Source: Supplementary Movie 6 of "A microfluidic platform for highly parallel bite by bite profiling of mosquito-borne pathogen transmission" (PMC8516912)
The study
The authors build Vectorchip, an array of small wells closed by an ultra-thin PDMS (silicone) membrane that freely moving mosquitoes can probe, and test the wells for mosquito DNA, viral RNA and infectious virus.

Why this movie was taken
It was made to image saliva directly during probing. Aedes aegypti females were fed 0.4% rhodamine B in 10% sucrose for at least 48 h; the dye stains the body, including saliva, so bright signal is rhodamine fluorescence. Illumination was a 532 nm laser, with a 550 nm long-pass emission filter and a camera with a 100 mm macro lens. It is a single view, shown in brown tones, of mosquitoes on a membrane surface; the exact membrane used in this clip is not stated. The file opens with a title card carrying a still image. No clock or scale bar is visible in the supplied frames, and frame interval and playback speed are not given.

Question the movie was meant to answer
Does fluorescent material appear on the surface as mosquitoes move and probe, and if so, where and when?

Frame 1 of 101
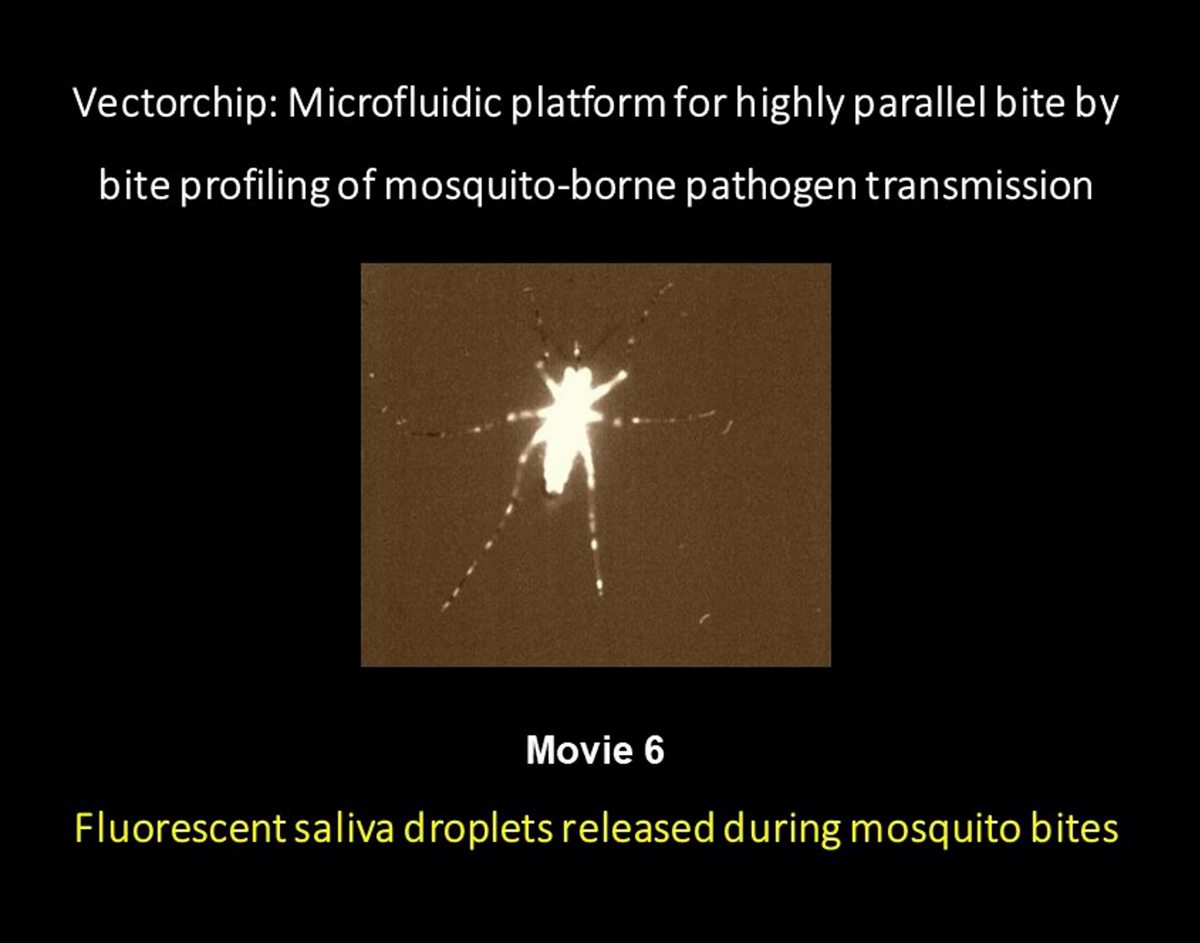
The system is a female Aedes aegypti that delivers saliva through her mouthparts, the route by which an infected female passes on virus. From other work, paired salivary glands in the thorax secrete into ducts that join at a pump in the head. This drives saliva down the hypopharynx, one of the needle-like stylets, which pierce while the sheathing labium bends back. Females salivate while probing, before and during blood uptake; the saliva carries apyrase and other factors that counter clotting and vessel constriction.

Rhodamine B from the sugar meal has spread well beyond the gut: the head, thorax and abdomen are so bright that internal organs, including the glands, cannot be separated. The legs glow in segments, probably because pale scale bands and joints let more fluorescence out than dark-scaled cuticle. A small bright point ahead of the head probably marks part of the proboscis.

The female stands with legs splayed, but this is a title-card still, so it shows neither active probing nor salivation. Faint specks already lie around her; they could be earlier saliva, excreta, shed scales or stained debris. The test is whether new fluorescent spots appear where the proboscis tip touches, rather than beneath the feet or abdomen.

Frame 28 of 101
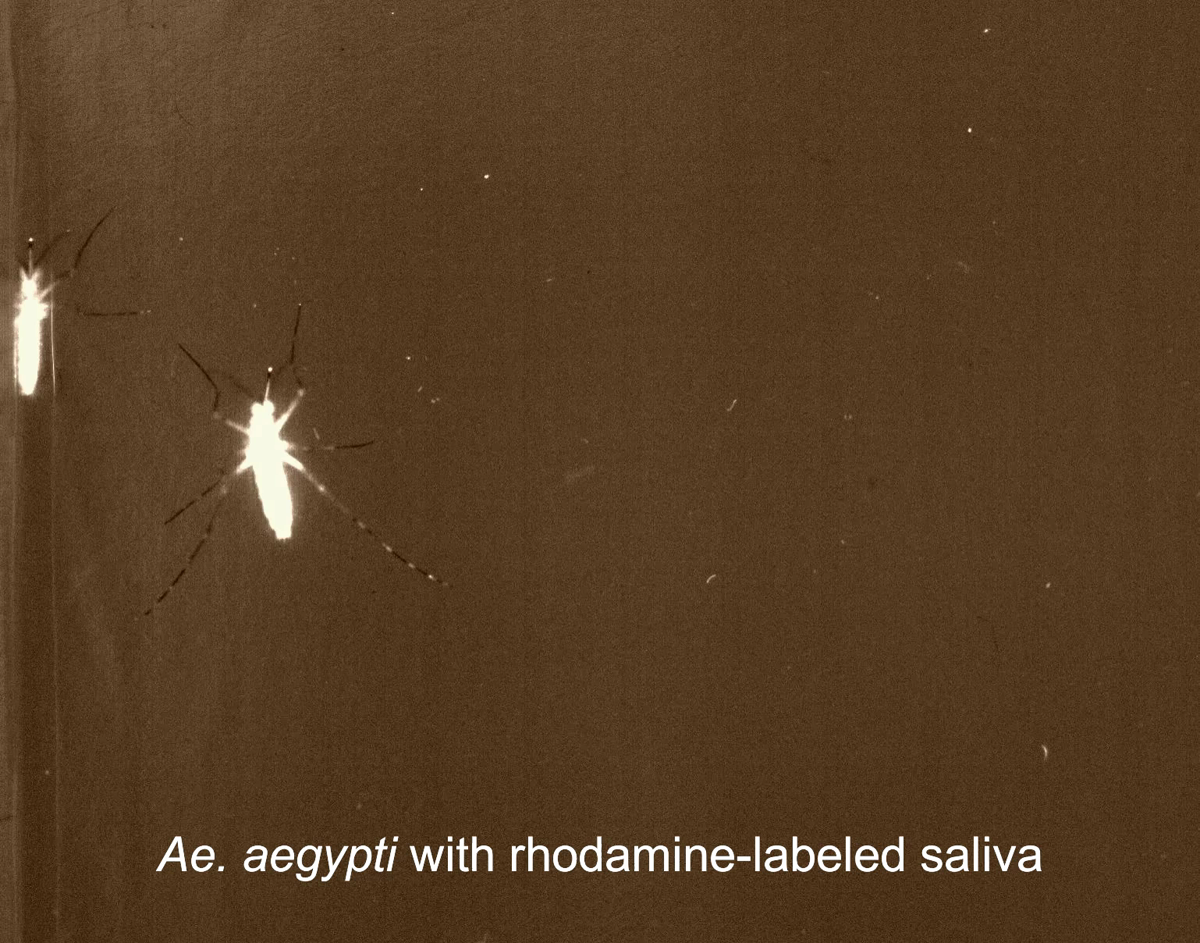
The footage now shows two *Aedes aegypti* females, one near the membrane's edge and one farther in, before any salivation can be demonstrated. Each female holds her proboscis ahead of her head, and it ends in a bright point. This is probably the labella, the soft, sensory lobes at the labium's tip, whose thin cuticle lets rhodamine fluorescence out; a saliva bead there is also possible. Both females show it, which favours anatomy. From other work, the labella taste and feel the surface before the stylets pierce, but a single view cannot tell contact from piercing.

Several specks, including two curved fragments and a faint smear, keep the same arrangement as in the title still, where a female stood over this now-empty patch. They are fixed to the surface, and the curved ones are probably scales or fibres rather than saliva. The dots scattered elsewhere have no visible origin, so only new dots left at a proboscis tip would indicate released saliva.

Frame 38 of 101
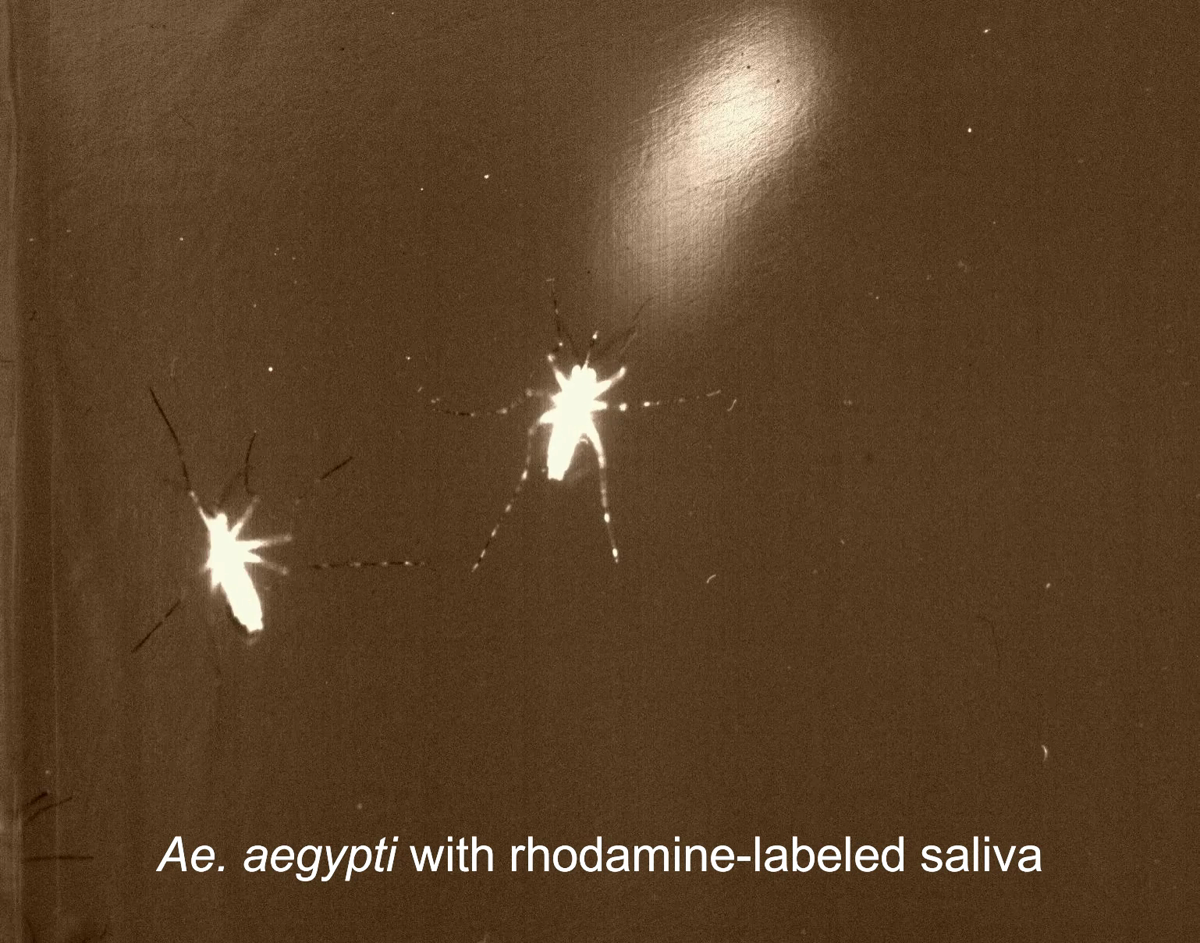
Two females have probably salivated where they probed: each has left, and a compact fluorescent dot remains where her proboscis tip had been. The inner female kept her tip on one spot for most of this interval before moving off; the edge female left earlier, and her dot is fainter. This corrects my earlier preference for labellar anatomy, since at least part of each bright point was material on or in the membrane. Its place at the head end argues against excreta. Dots already present before the females arrived cannot be excluded, but two such coincidences are unlikely.

From other work, females eject saliva while searching for blood, so deposition need not mean feeding. The dye does not show whether virus would be present.

A third female gives a cleaner test. She lands on membrane that was blank and holds a bright point ahead of her head on one spot from the moment she settles, while her legs shift. By the end a thin bright streak reaches just past that point, away from her head. It may be the first of her stylets passing beyond the labium's tip, or the tip tilting. The broad glow beyond her is probably a mosquito flying out of focus, not spreading saliva.

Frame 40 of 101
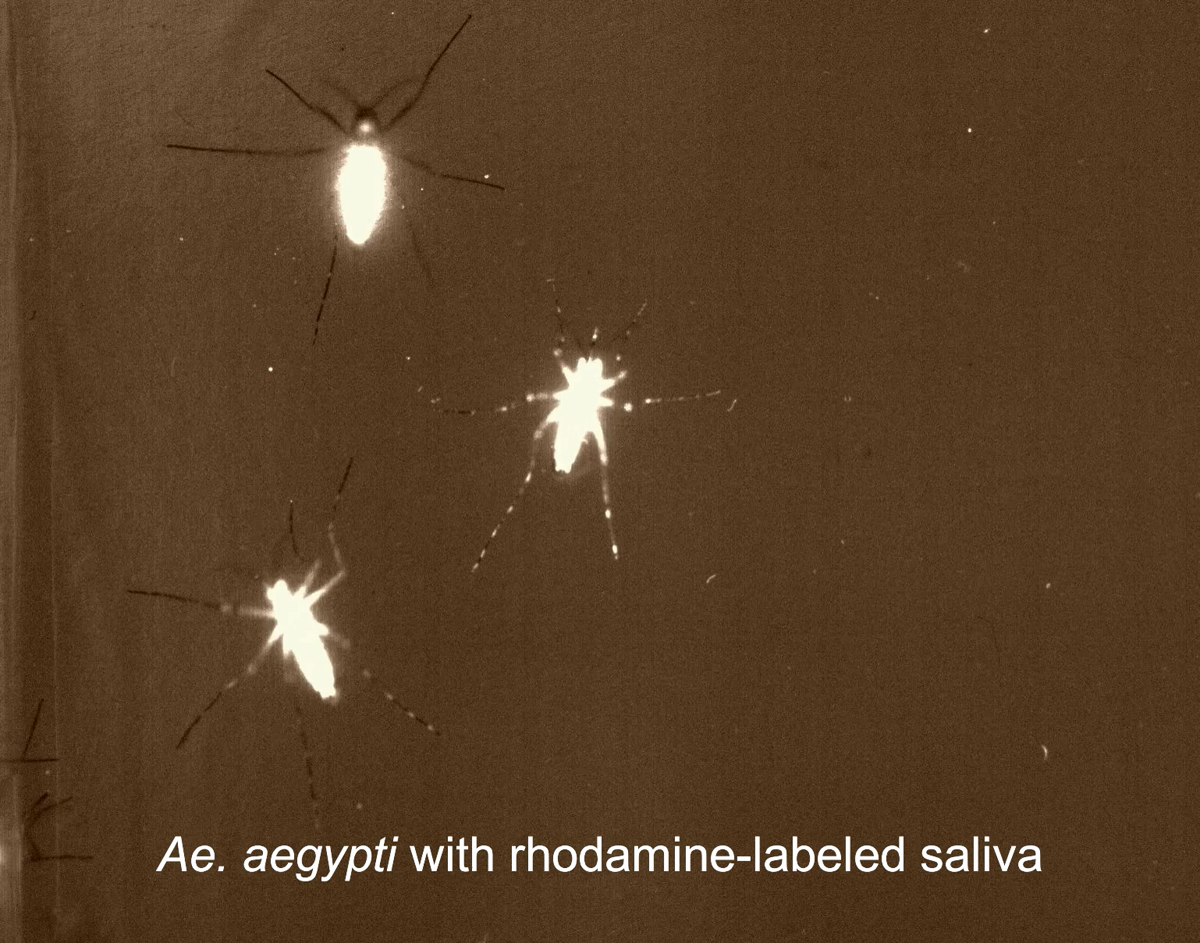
The third female is probably piercing the membrane. Her feet and the bright point ahead of her head hold their places while her knees flex and her head draws about a third closer to that point, and the thin streak beyond it lengthens to nearly a tenth of her body length. That is expected if the labium stays pressed to the surface while the stylets slide on through it. A tilted labium could look similar, and saliva release stays untested because her tip has not lifted.

The former inner female, now nearer the edge, is instead relocating, stepping backward and sideways. She leaves no obvious trail, though one faint speck now lies near where her head passed, of uncertain origin, so walking itself barely marks the surface. The two compact dots, probably saliva, neither spread nor fade, as expected of small deposits fixed on or in the membrane.

A newcomer has settled nearby with a brilliant abdomen but a much darker thorax and legs. Her dye may sit mainly in the gut or sugar-storing crop, though her posture or height off the membrane could contribute. One foot rests beside a dot that predates her arrival, so she did not make it.

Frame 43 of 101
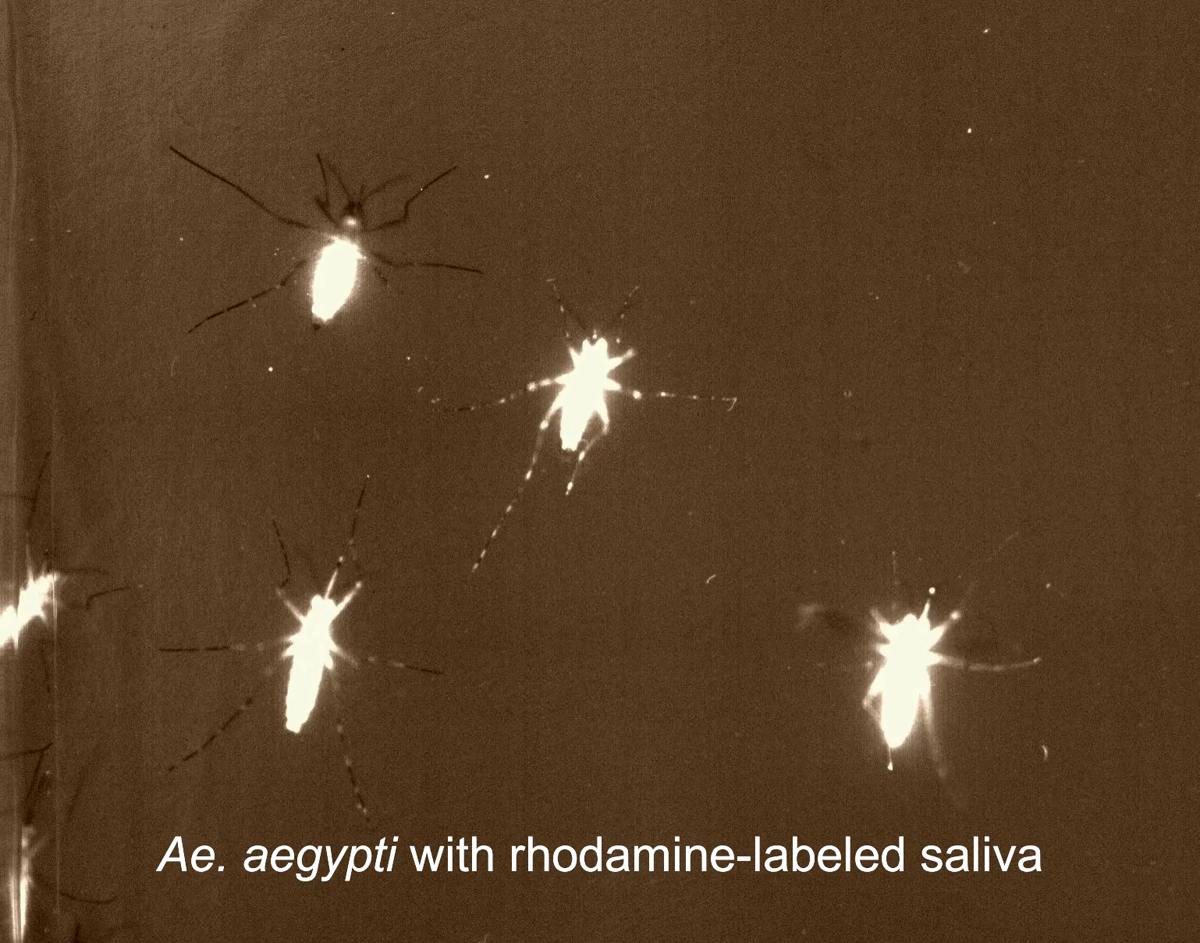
The third female drives her head down to her fixed tip, as if sliding her stylets deeper. The bright point holds its spot while her head closes most of the remaining distance and she draws in a hind leg; the thin streak beyond the point persists. From other work, the head comes down as the stylets enter and the labium bows. Leaning forward alone would explain the approach but not the streak, so piercing is now the likelier reading. Only her leaving will show a deposit.

Another female has just landed farther in, already with a bright point ahead of her head where the membrane was blank before. It is probably her stained proboscis tip or a saliva bead, so anatomy may contribute more than I allowed when the first dots appeared. A point behind her abdomen could be excreta or a leg segment.

The dark-legged female backs up and turns without leaving a visible dot. Her thorax stays dark through this, which weakens posture as the cause and favours dye held mainly in her abdomen; if so, her saliva may be poorly labelled. The edge female turns and extends her proboscis, but shows no clear deposit. The two earlier dots persist.

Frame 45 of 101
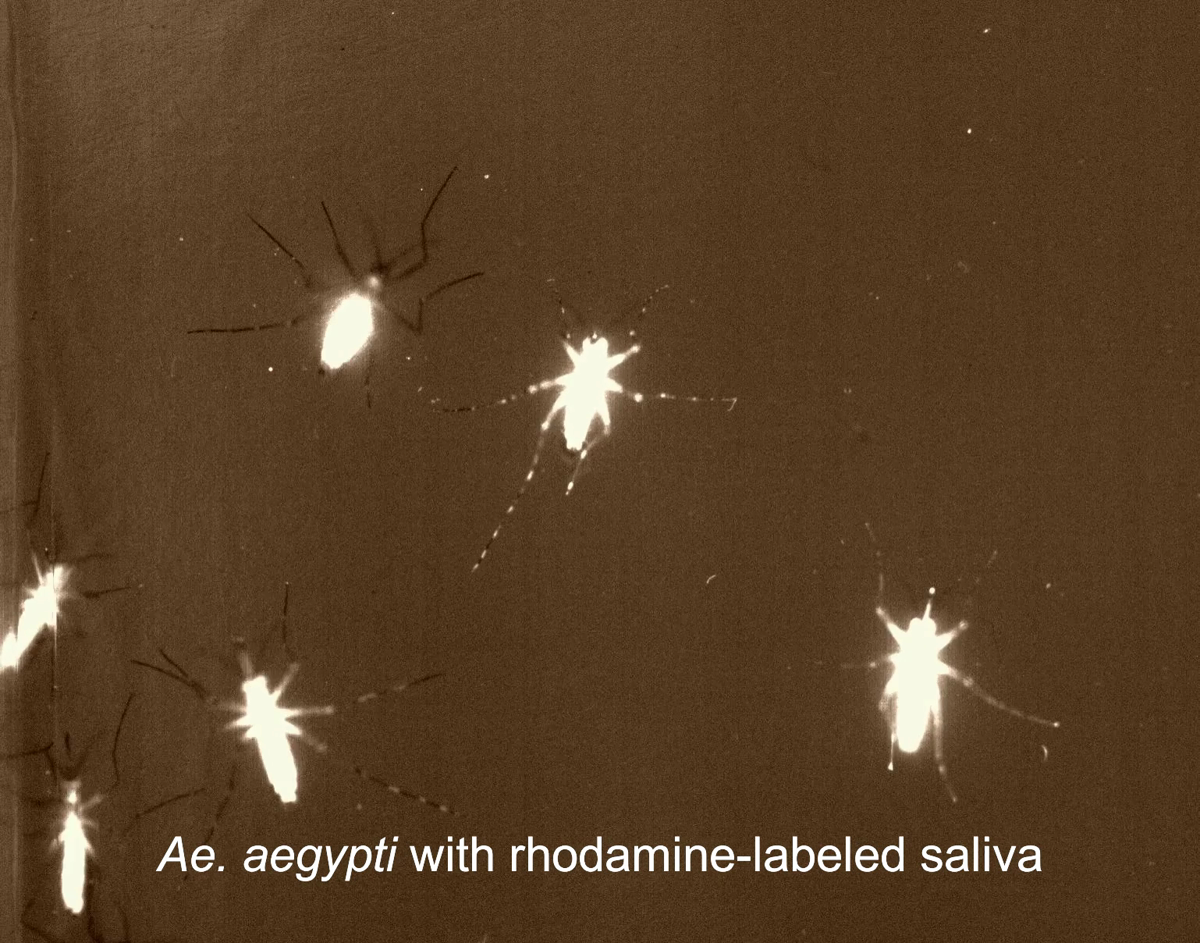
The newest arrival has probably begun probing: she swings her head and abdomen sideways while the bright point ahead of her head stays at one spot on the membrane, as if her mouthparts were anchored there. This fits a labium tip pressed down while the legs reposition the body, but piercing and saliva release remain unproven until she lifts away. The point behind her abdomen now lies at the end of a planted hind leg, so it is probably a leg segment, not excreta.

The third female also keeps her tip in place, with only small leg and abdominal shifts, so she is probably still probing.

The edge female gives a useful contrast. She backs away and turns from where her glowing proboscis was extended, yet leaves no visible dot. A stained proboscis therefore need not mark the membrane; she may have held it above the surface or released too little saliva to detect. The dark-legged female also backs up without leaving a mark, and the two earlier dots persist.

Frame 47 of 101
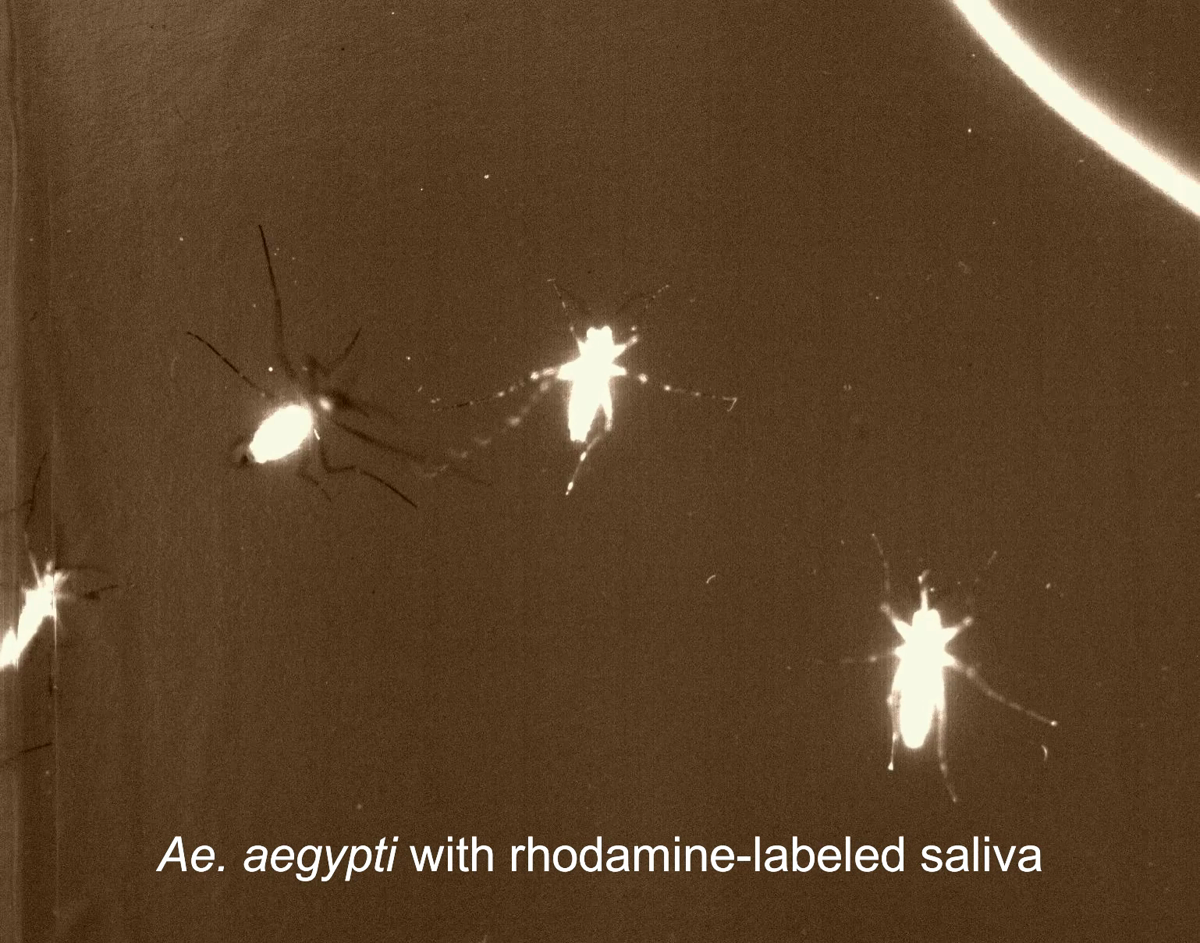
The newest arrival has probably left saliva at her first probing site. She lifts her proboscis while keeping nearly the same stance, and the tip moves to a second spot just beyond. Where it had rested, a smaller, dimmer dot stays behind on membrane that was blank before she landed. The bright point was therefore a stained labium tip over a deposit, not anatomy alone. Dye rubbed off the wet labella could leave a similar mark.

The edge female and a neighbour at the margin have gone, and the patch where the edge female's proboscis pointed is still blank. The bright arc is probably a mosquito flying during the exposure; which one cannot be told.

The dark-legged female backs up again, and her leg crosses the third female's. The third female lifts a hind leg and keeps it raised, perhaps in response to touch, though mosquitoes often hold hind legs up. Her head now moves over her fixed tip, hiding it and the streak beyond, as expected if the stylets are sunk further. The earlier dots persist.

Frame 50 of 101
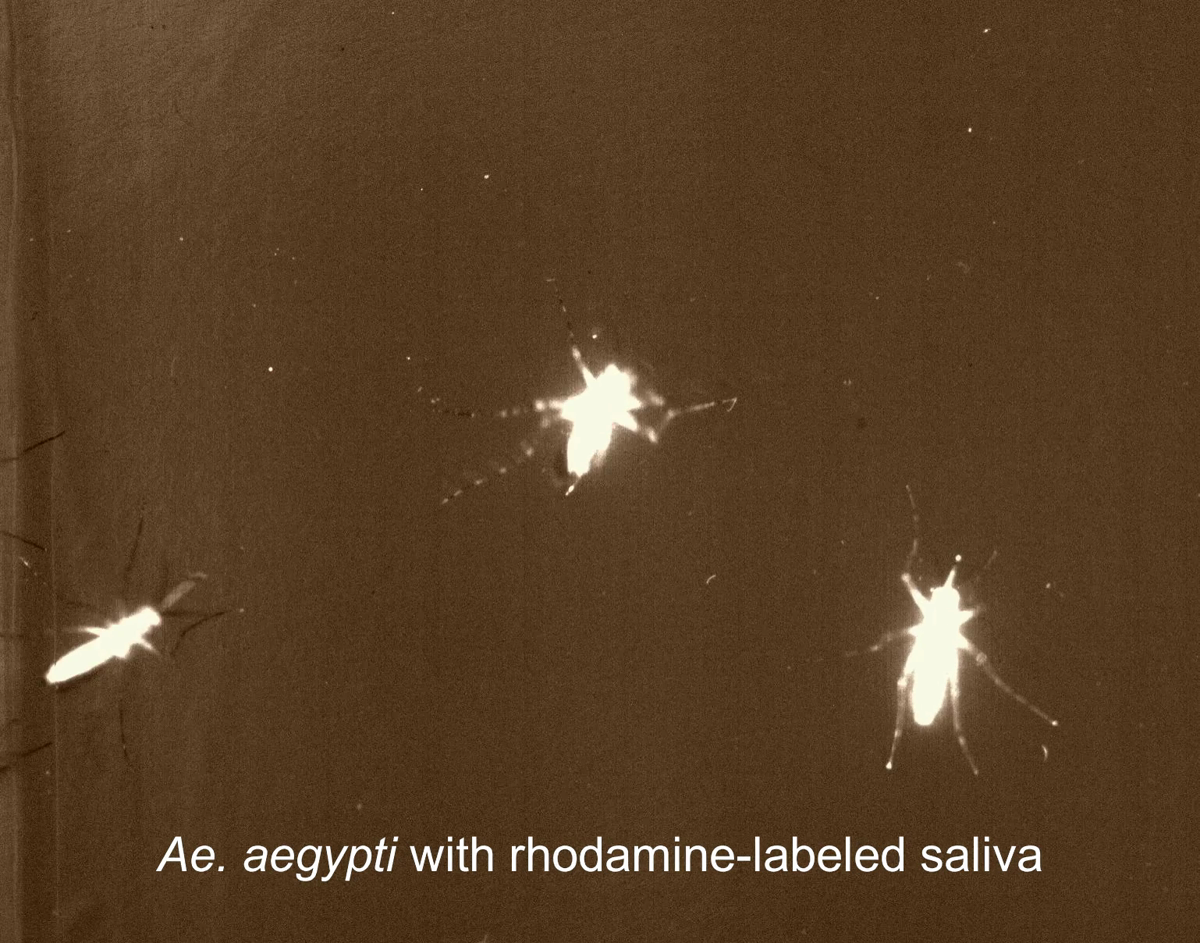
The third female has probably left saliva where she probed. After holding still with her head over the spot, she backs up and twists, and this uncovers a compact bright point at exactly the site her tip had held since she landed, on membrane that was blank beforehand. The point lies to one side of her new body axis, which favours a deposit over a tip she still carries. Her proboscis could still reach it at an angle, so she must move farther away to settle this.

The newest arrival is sampling the membrane in a series of touches. She steps forward, and her bright tip settles at a third spot and stays there. A faint dot beside her foreleg marks her second, brief touch, and her first dot persists at the edge of her head. Each mark sits where the tip had been and nowhere else along her path, as expected of release, or dye transfer, at the mouthparts.

The dark-legged female has left, and only the dot that predated her remains where she stood. She may not have salivated, or her saliva may carry too little dye to detect. Another, bright-bodied female walks in from the margin without a visible deposit.

